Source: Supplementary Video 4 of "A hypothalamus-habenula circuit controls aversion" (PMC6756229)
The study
The authors compare two inputs to the lateral habenula (LHb), from the globus pallidus internal segment and from the lateral hypothalamic area (LHA), using tracing, optogenetics and calcium imaging in behaving mice.

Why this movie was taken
It shows LHb-projecting LHA Vglut2 neurons during fear conditioning. In Vglut2-Cre mice, retrograde HSV-Flpo in the LHb plus Cre-on/Flpo-on GCaMP6m in the LHA restricts the calcium sensor (brighter when calcium rises) to these cells, imaged through a GRIN lens with a head-mounted microscope. Each session had five 10 s tones, with a mild foot shock (0.4 mA) in the last 1 s. Left: Day 1; right: Day 2. Top: greyscale calcium image; green, red and blue arrowheads mark three selected neurons. Below: their extracted traces in matching colours, in standard deviations (bars 6 sd, 5 s). Dashed lines: tone start, then shock start. Note and lightning icons at left presumably stand for tone and shock. Playback 2x; which trial is shown, and the image scale, are not stated.

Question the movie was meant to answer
How does calcium in these neurons behave around the tone and the shock, and does it differ between days?

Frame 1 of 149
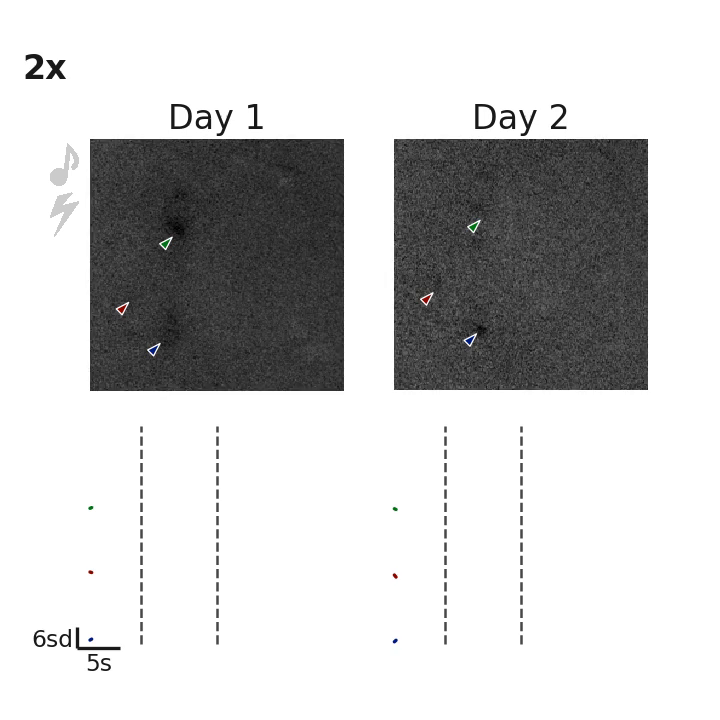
These are glutamatergic (Vglut2) neurons of the lateral hypothalamic area that send axons to the lateral habenula. From other work, they excite habenular cells, which in turn drive GABAergic midbrain neurons that restrain dopamine neurons, so the pathway can carry a "this is bad" signal. When such a neuron fires, calcium enters through voltage-gated channels and GCaMP6m brightens. The sensor outlasts the spikes, so it reports bursts of activity rather than single spikes. The experiment asks whether these cells respond to the shock itself, and whether, with repeated pairing, the initially neutral tone comes to recruit them too, as a learned predictor would.

Right now the mouse is in the pre-tone baseline on both days: the traces have only just begun, about 6 s before the tone line, and both stimulus icons are dim. None of the three marked neurons stands out as a bright soma, so no strong calcium transient is under way. Dark patches lie beside two of the marked cells on Day 1 and one on Day 2. If the images are baseline-subtracted, as their flatness suggests, these cells may be below their reference calcium level, though motion or blood vessels could also darken them. Whether the same three cells were followed across days is not stated, but their similar arrangement makes it plausible.

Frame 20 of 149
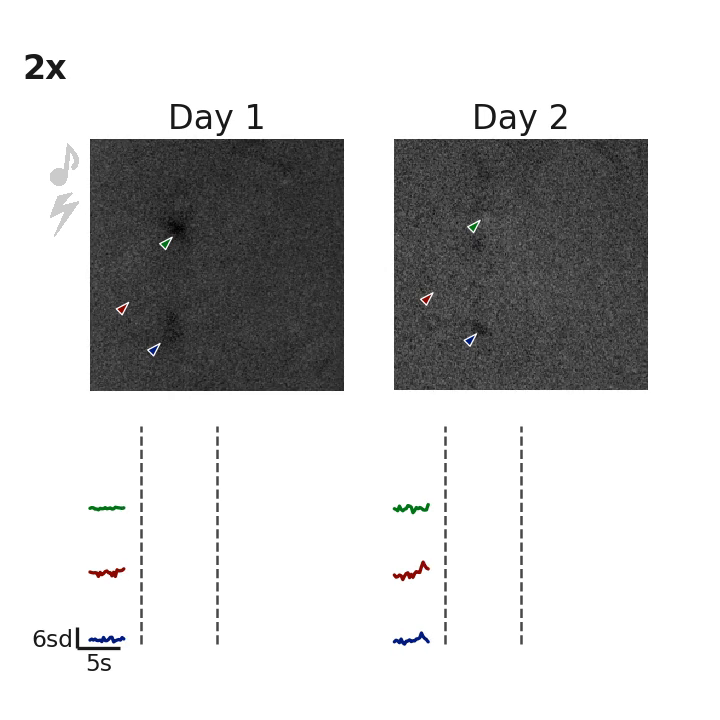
These neurons are still in the pre-tone baseline, now about 4 s into the traces and some 2 s short of the tone. On Day 1 all three traces stay almost flat, so the cells are probably silent or firing too sparsely for GCaMP6m to build up a visible signal.

On Day 2 the middle-trace neuron climbs roughly 4 sd within about a second and starts to fall, while the bottom-trace neuron makes a smaller bump at nearly the same moment. With no tone or shock yet, this cannot be a response to the cue in this trial. The tissue at the middle cell brightens faintly but more than its surroundings, and the bottom cell's site does so more weakly, so a brief burst of their own activity is likelier than shared background alone. A common input, perhaps linked to movement or arousal, could lift both cells, although so small a signal does not exclude brain motion. The busier Day 2 baseline need not mean more firing, because sd scaling enlarges noise when a session's overall signal is small.

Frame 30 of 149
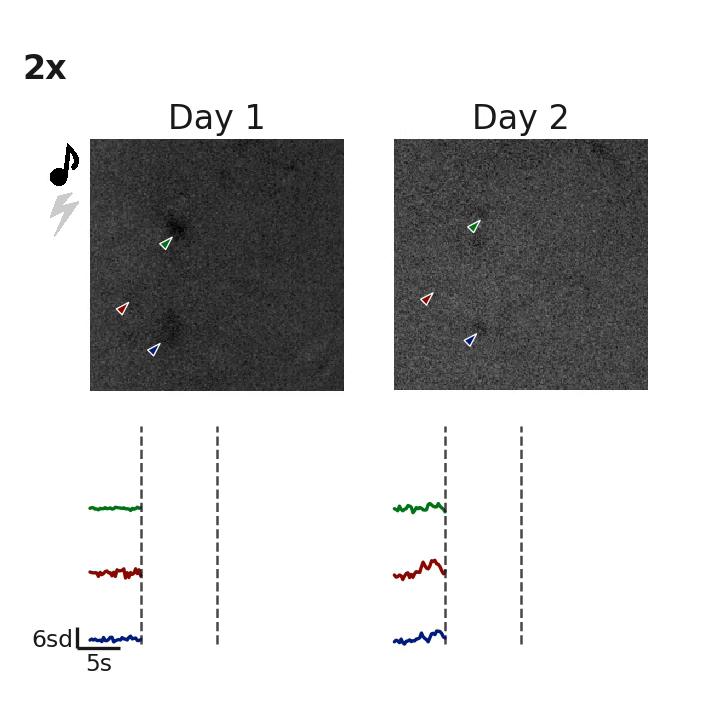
The tone has only just come on, so its effect on these neurons cannot be judged yet. Auditory input would need a moment to reach the hypothalamus and build visible calcium. On Day 1 all three cells reach tone onset essentially flat, a quiet baseline against which any recruitment should stand out.

On Day 2 the middle-trace neuron did not simply decay, as my last note implied. It rose again to about 5 sd above its early low, then fell most of the way back in about a second, before any tone effect could appear. The bottom-trace neuron drifted up and then dipped, while the top one rose by about 1–2 sd and fell back. The field paled only slightly, whereas the sites of all three marked cells, and an unmarked site above the top one, brightened more than the tissue around them and faded by tone onset. That favours weak spontaneous activity in several of these cells over a shared haze. It could reflect arousal, movement or, as a guess, expectation in a place where the mouse has already been shocked, though a small brain shift is not excluded.

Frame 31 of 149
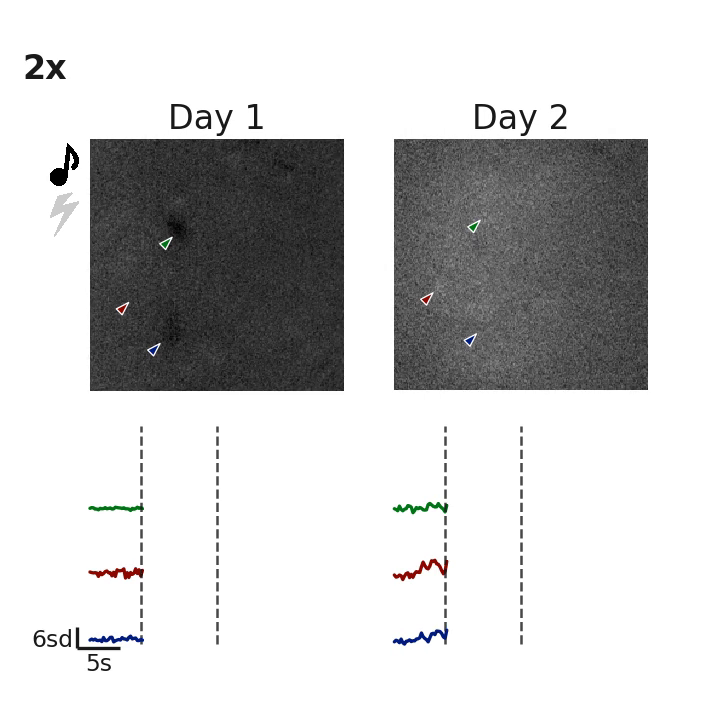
On Day 2 the hypothalamic population may be starting to respond to the tone, but this is one step of about 0.2 s and not yet a secure event. All three traces turn upward together just past tone onset, the middle neuron by roughly 3 sd and the other two by less. The rise only brings the middle cell back to about its pre-tone peak. The Day 1 neurons stay flat through the same moment.

The timing is fast but possible, since auditory signals can cross the brain in tens of milliseconds and GCaMP6m can begin to brighten within 0.1–0.2 s. However, the Day 2 brightening is a broad haze around the marked cells, with no sharp soma. It could be summed calcium from out-of-focus cell bodies and processes recruited together, or a movement artefact if the mouse startled at the sound. A learned cue response should outlast this frame and resolve into individual cells.

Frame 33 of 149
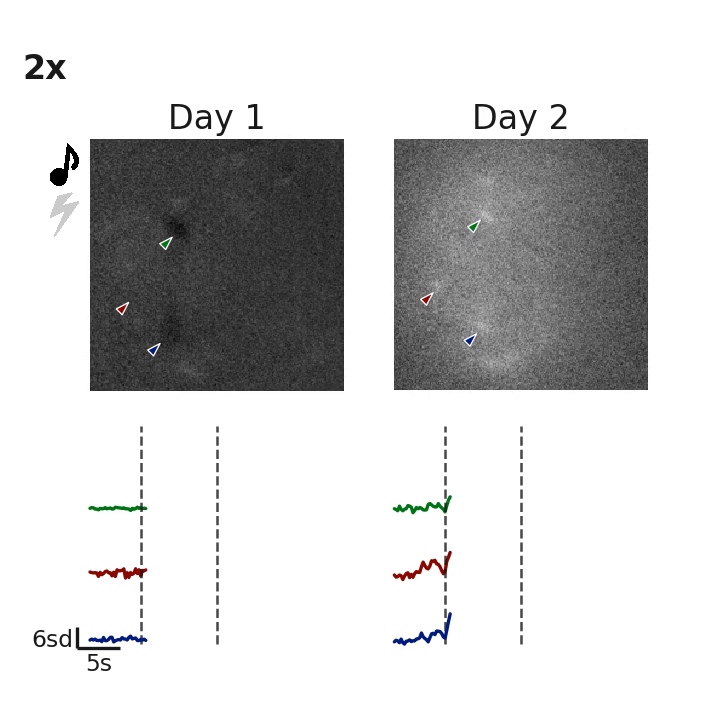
On Day 2 the tone is now recruiting these habenula-projecting neurons, well before any shock. All three traces keep climbing through about 0.6 s after tone onset, by roughly 4, 5–6 and 7 sd from top to bottom, and each passes its pre-tone peak. GCaMP6m reaches its maximum a few tenths of a second or less after a single spike, so this continued rise suggests that the cells are still firing.

Faint bright spots now emerge beside all three arrowheads, and at unmarked sites above and below them, which makes real somatic calcium more likely than it looked in my last note. The surrounding haze also brightens, probably from out-of-focus cells and neurites, so shared fluorescence still inflates the traces and movement is not excluded.

The marked Day 1 cells stay flat to the same kind of cue, although a few unmarked patches there brighten slightly. That difference fits a learned prediction of shock, but general sensitization or arousal could also explain it.

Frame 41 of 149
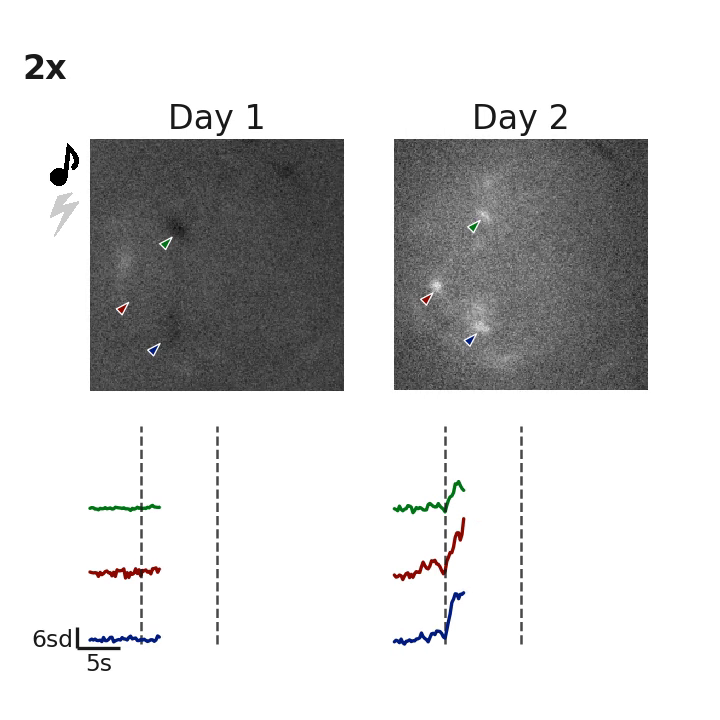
On Day 2 the tone response resolves into separate cells with their own time courses, about 2.2 s into the cue and still long before any shock. The bottom neuron rises fastest and holds roughly 12–13 sd above its tone-onset level from about 1.1 s. The top one peaks near 9 sd at about 1.5 s and then slips back, its soma dimming with it. The middle one dips briefly, then climbs to about 15 sd.

The surrounding haze fades slightly while distinct somata stay bright, so shared fluorescence or movement can no longer explain most of the signal, as I had feared. A held plateau needs continued calcium entry, so the bottom cell is probably still firing, whereas the top cell's firing has probably slowed. Such differences could come from different inputs or from adaptation.

On Day 1 the three marked cells remain almost flat, and the dark patches at two of them stay as dark against their surroundings. Yet the Day 1 field pales from about 1.2 s and peaks about 2 s into the tone, well beyond its pre-tone fluctuations, and a diffuse unmarked patch near the middle cell stands out. Other cells or processes out of focus therefore probably respond weakly to the tone already on Day 1, although movement could pale the field too.

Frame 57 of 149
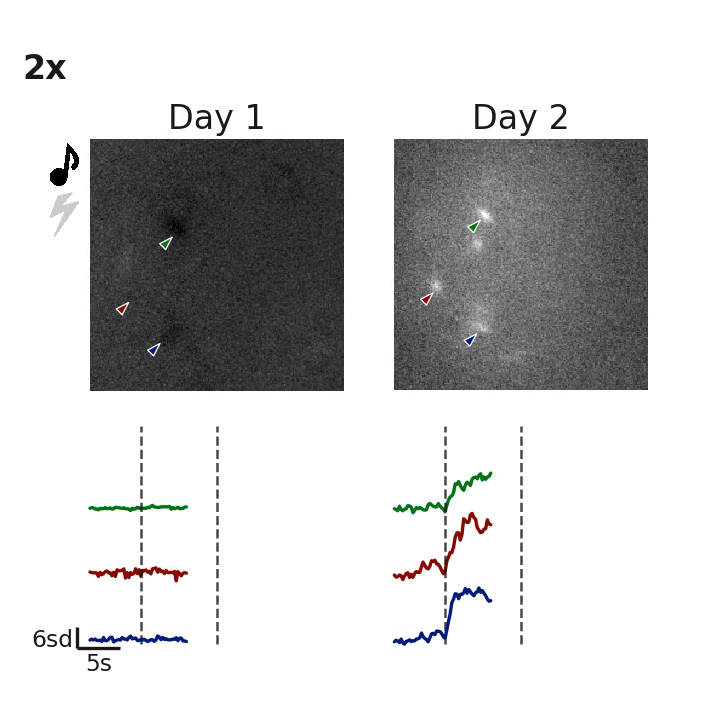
On Day 2 the tone keeps this population active about 5.4 s into the cue, still some 3.5 s before the shock, with the cells taking different courses. The top neuron recovers from its dip and climbs to about 11 sd above tone onset, its soma now the brightest. I took that dip as slowing, but it was only a pause. The middle neuron peaks near 16–17 sd at about 3 s, drops, then partly rebounds. The bottom one holds its plateau to about 4 s, then sags to about 11 sd.

An unmarked cell just below the top neuron lights up late, while unmarked patches above it and below the bottom cell fade. GCaMP6m signal falls substantially within a second or two of firing stopping, so the cells probably keep spiking, and their staggered activity could sustain excitation of the habenula through the cue. That fits shock anticipation, though freezing or arousal could contribute.

The marked Day 1 cells remain essentially flat. The field there has returned to its pre-tone level and the unmarked patch has dimmed by about half, so the early Day 1 brightening was a transient one.

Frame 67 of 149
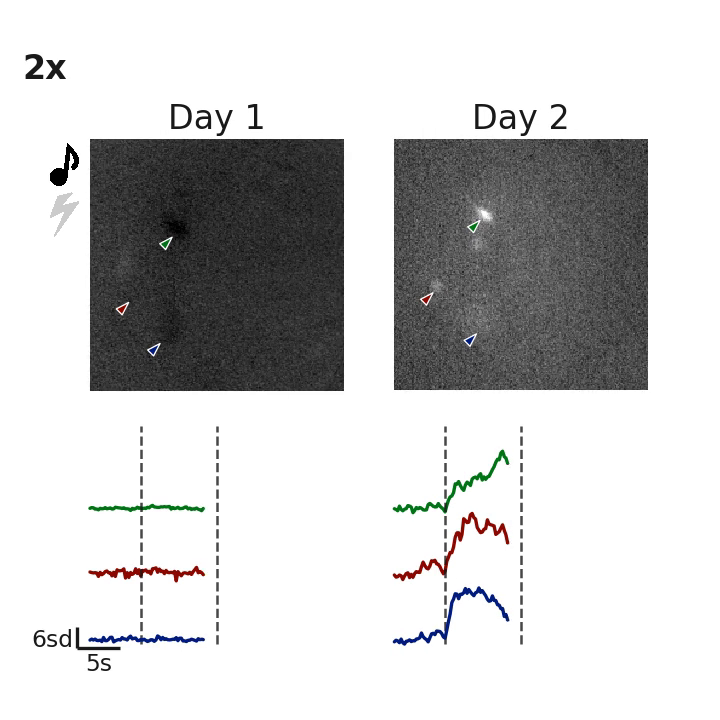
On Day 2 the tone response is breaking up before the shock arrives, now about 7.4 s into the cue with some 1.6 s to go. The top neuron climbs from about 11 to 17–18 sd above its tone-onset level by about 6.8 s, its soma outshining every neighbour, so its firing probably intensified late in the cue. Meanwhile the bottom neuron sinks steadily to about 6 sd. That is slower than GCaMP6m would clear calcium if spiking stopped outright, so its firing probably tapers, through adaptation or waning input.

In the last 0.7 s all three signals fall together, the middle one to about 9 sd, and the haze and an unmarked cell below the top neuron dim too. A common drive may be withdrawing, though shared background or movement could contribute. This weakens my idea that staggered cells sustain habenular excitation through the whole cue.

The marked Day 1 cells stay near baseline. The unmarked patch there brightens again to about its early-tone strength and then fades partway, this time without the field paling, so some local activity probably recurs during the Day 1 tone.

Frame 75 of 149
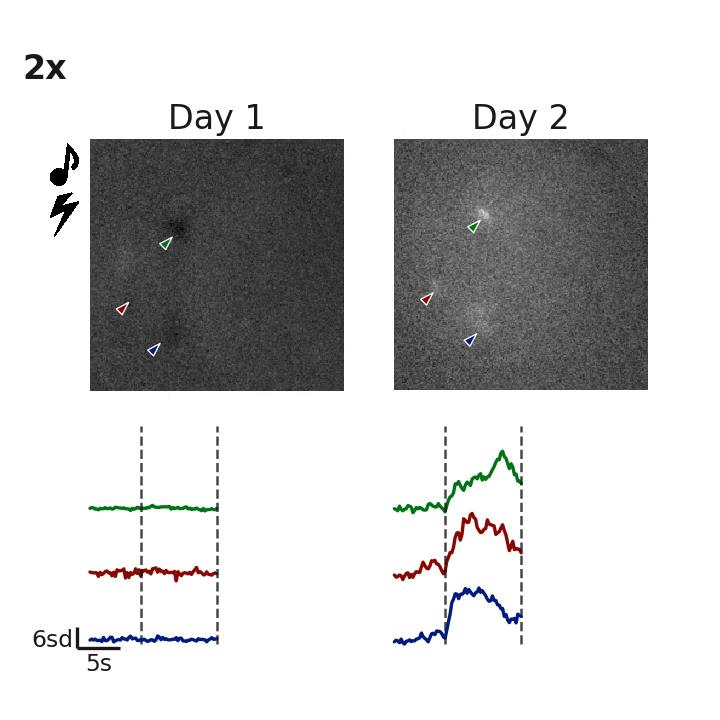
On Day 2 the tone response wanes before the shock but does not end, so these neurons meet the shock with calcium still raised. The top neuron falls from its 18 sd peak to about 8–9 sd above tone onset over roughly 2 s, its soma dimming with it. The middle one drops to about 6–7 sd, and the unmarked cell below the top neuron fades from view. GCaMP6m would clear further in that time if spiking had stopped, so firing has probably slowed rather than ceased.

The bottom neuron instead bottoms out near 5 sd about 1 s before the shock and edges up to about 7 sd as its diffuse patch brightens. That weakens my idea of a single shared drive being withdrawn.

The shock has only just begun. The marked Day 1 traces are still flat, having shown no clear tone response, but that field pales in this last step. This could be the first out-of-focus calcium evoked by the shock, or movement from a flinch, and is too brief to separate.

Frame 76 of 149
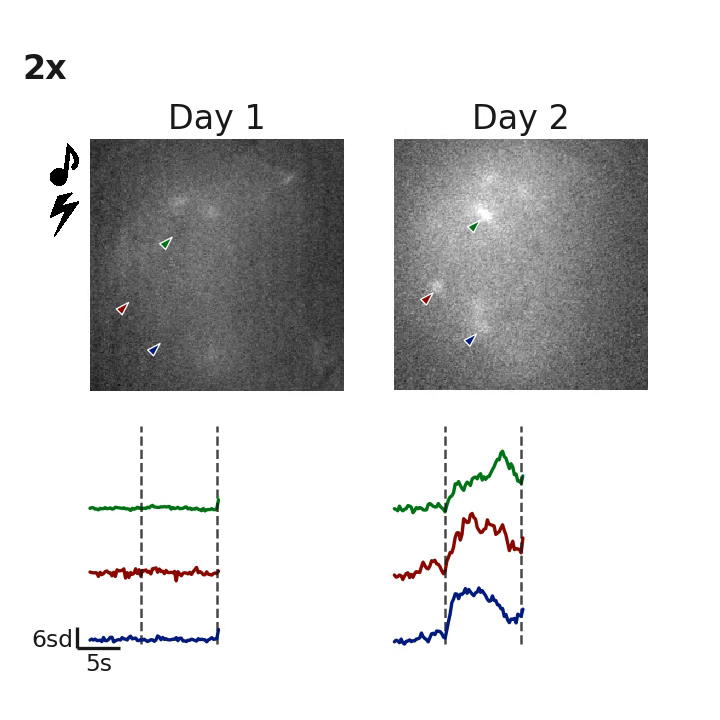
The shock now appears to drive this population on both days, within about 0.2–0.4 s of its onset, in line with a direct response to the aversive stimulus. On Day 1 the top and bottom neurons, silent through the tone, leave baseline together by roughly 3 sd, while the middle one barely moves. Three unmarked, soma-like spots also emerge, two of them near the top neuron. The dark patches by the marked cells fill in, as rising calcium would do, though haze could mask them too.

On Day 2 the shock adds to calcium left from the tone. The middle neuron jumps about 4 sd, the others about 2, and two unmarked cells appear above the top one. The marked somata brighten in place, so a large sideways shift is unlikely there.

This strengthens the calcium reading of the Day 1 paling I noted. Pain-related input to many cells at once could explain the haze, but a flinch that shifts focus could contribute, so persistence must decide.

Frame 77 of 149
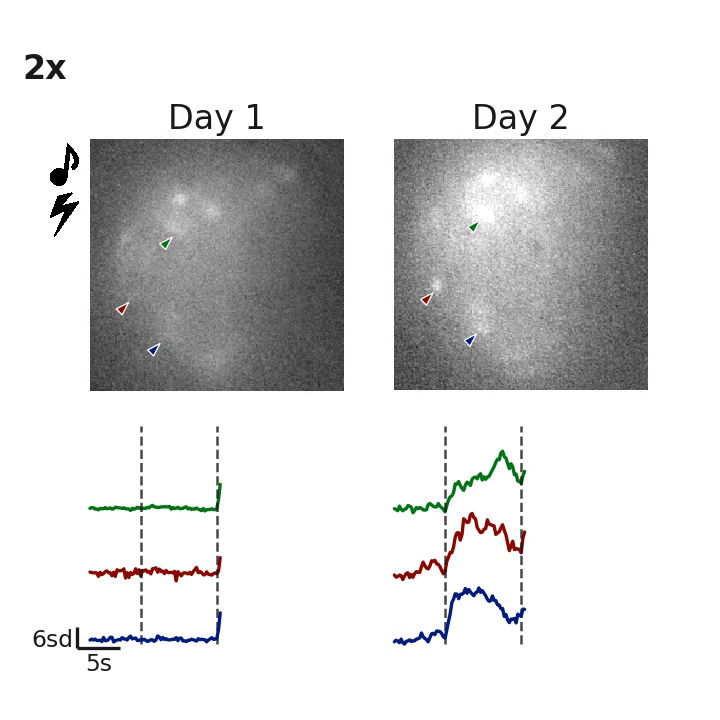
The shock now clearly recruits these habenula-projecting neurons on Day 1, in cells that ignored the tone. About 0.3–0.4 s after shock onset, the top and bottom traces reach roughly 7–8 sd above baseline and the middle one about 4–5 sd, so the middle cell joins after barely moving a step earlier. A diffuse patch appears beside the top arrowhead, and two unmarked somata above it brighten in place. Continued rise over successive steps fits a burst of spiking driven by pain-related input, reaching cells with no sign of tone recruitment. A flinch may still contribute, because a third unmarked spot blurs and shifts slightly.

On Day 2 the middle neuron gains about 2 sd more, the top slightly more than 1, while the bottom stays nearly level. Unmarked cells above the top neuron light up strongly. That a marked cell stalls while the field brightens argues against haze alone setting the traces. The smaller added rise could reflect reduced drive or calcium already raised by the tone; separate sd scaling prevents comparing days directly.

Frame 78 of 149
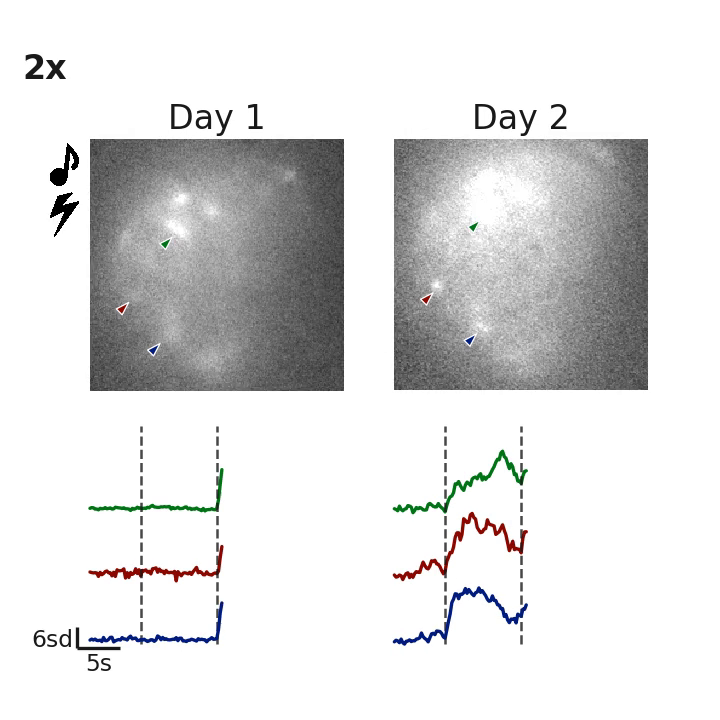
The shock keeps driving the Day 1 neurons, and the signal now resolves into cells, about 0.5 s after shock onset. The top, middle and bottom traces reach roughly 12, 8 and 11 sd above baseline with no downturn. Beside the top arrowhead, the diffuse patch sharpens into a bright, two-lobed structure, perhaps two touching somata. A steady climb over several steps implies repeated spiking. The unmarked spot that had blurred is compact again, so a flinch alone cannot explain the signal. The bottom cell stays diffuse and the middle shows no clear soma, so their traces may include more shared fluorescence.

On Day 2 the top and middle traces level off while the bottom gains about 1 sd and its soma sharpens. Unmarked cells above the top neuron merge into one saturated patch. The levelled traces lie below their tone peaks, so a sensor ceiling is unlikely; weaker added drive or adaptation is more plausible.

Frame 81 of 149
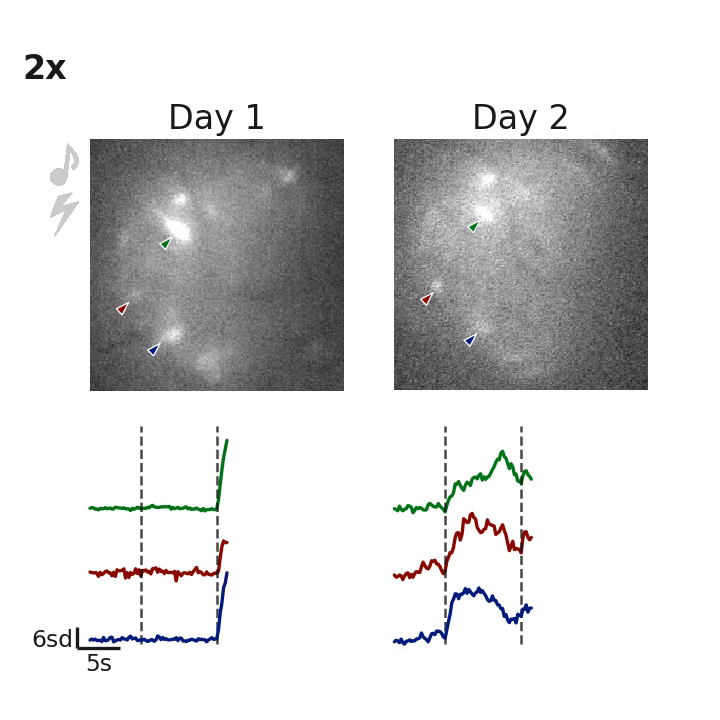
Shock-driven calcium keeps building on Day 1 as the 1 s shock ends, while the added Day 2 response is already fading. On Day 1 the top and bottom neurons climb to about 20 sd above baseline. The top soma brightens into an elongated body and a distinct soma emerges beside the bottom arrowhead, so that trace is not mostly haze, as I had suspected. The middle cell levels off near 9 sd with only a faint spot, and an unmarked cell near the top neuron dims. Such divergence argues for cell-specific firing over a common flinch artefact. The last rise, just after shock offset, could be continued spiking or sensor lag.

On Day 2 the top neuron loses about 2–3 sd, returning close to its pre-shock level, the middle one loses about 2, and the bottom dips and partly recovers. The haze clears, and the saturated patch separates into two bright cells, one at the top arrowhead. Part of that broad brightening was therefore probably a brief shared input, out-of-focus signal or movement.

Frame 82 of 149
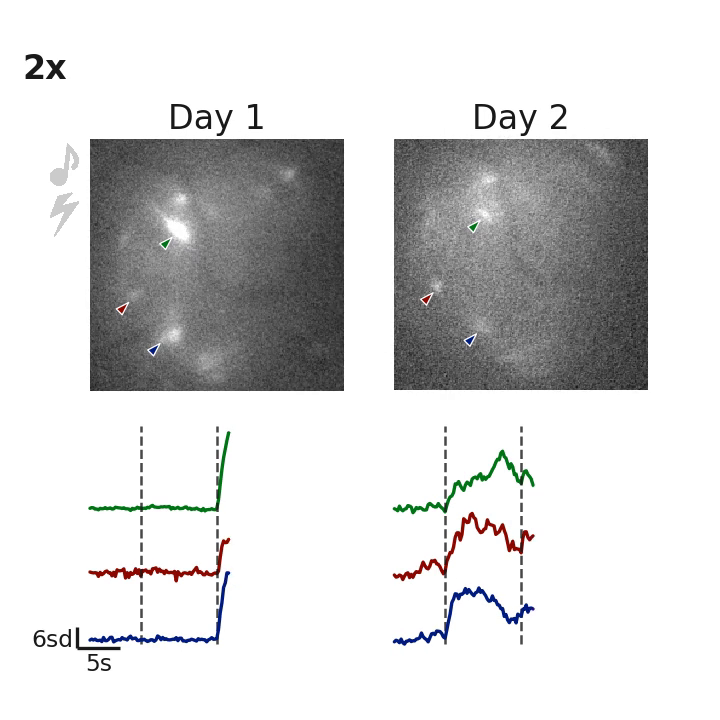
With the shock just over, the Day 1 neurons are parting ways. The top cell gains about 2 sd more, to roughly 22 sd above baseline, and its elongated soma stays the brightest in the field. The bottom cell levels off near 20 sd with its soma still distinct, and the middle one changes little at about 10 sd. About 0.3 s after shock offset, a continued rise probably reflects some lingering spiking in the top cell, though GCaMP6m's lag could still account for it. The bottom cell's plateau suggests that calcium entry now only balances clearance.

On Day 2 the top neuron loses about 2 sd more, which puts it at or just below its pre-shock level, and it dims along with the unmarked cell above it and the haze. The middle and bottom traces hold nearly steady, and the middle soma remains visible as the haze clears. Its signal is therefore its own calcium, which supports the idea that only part of the brightening at the shock was shared background.

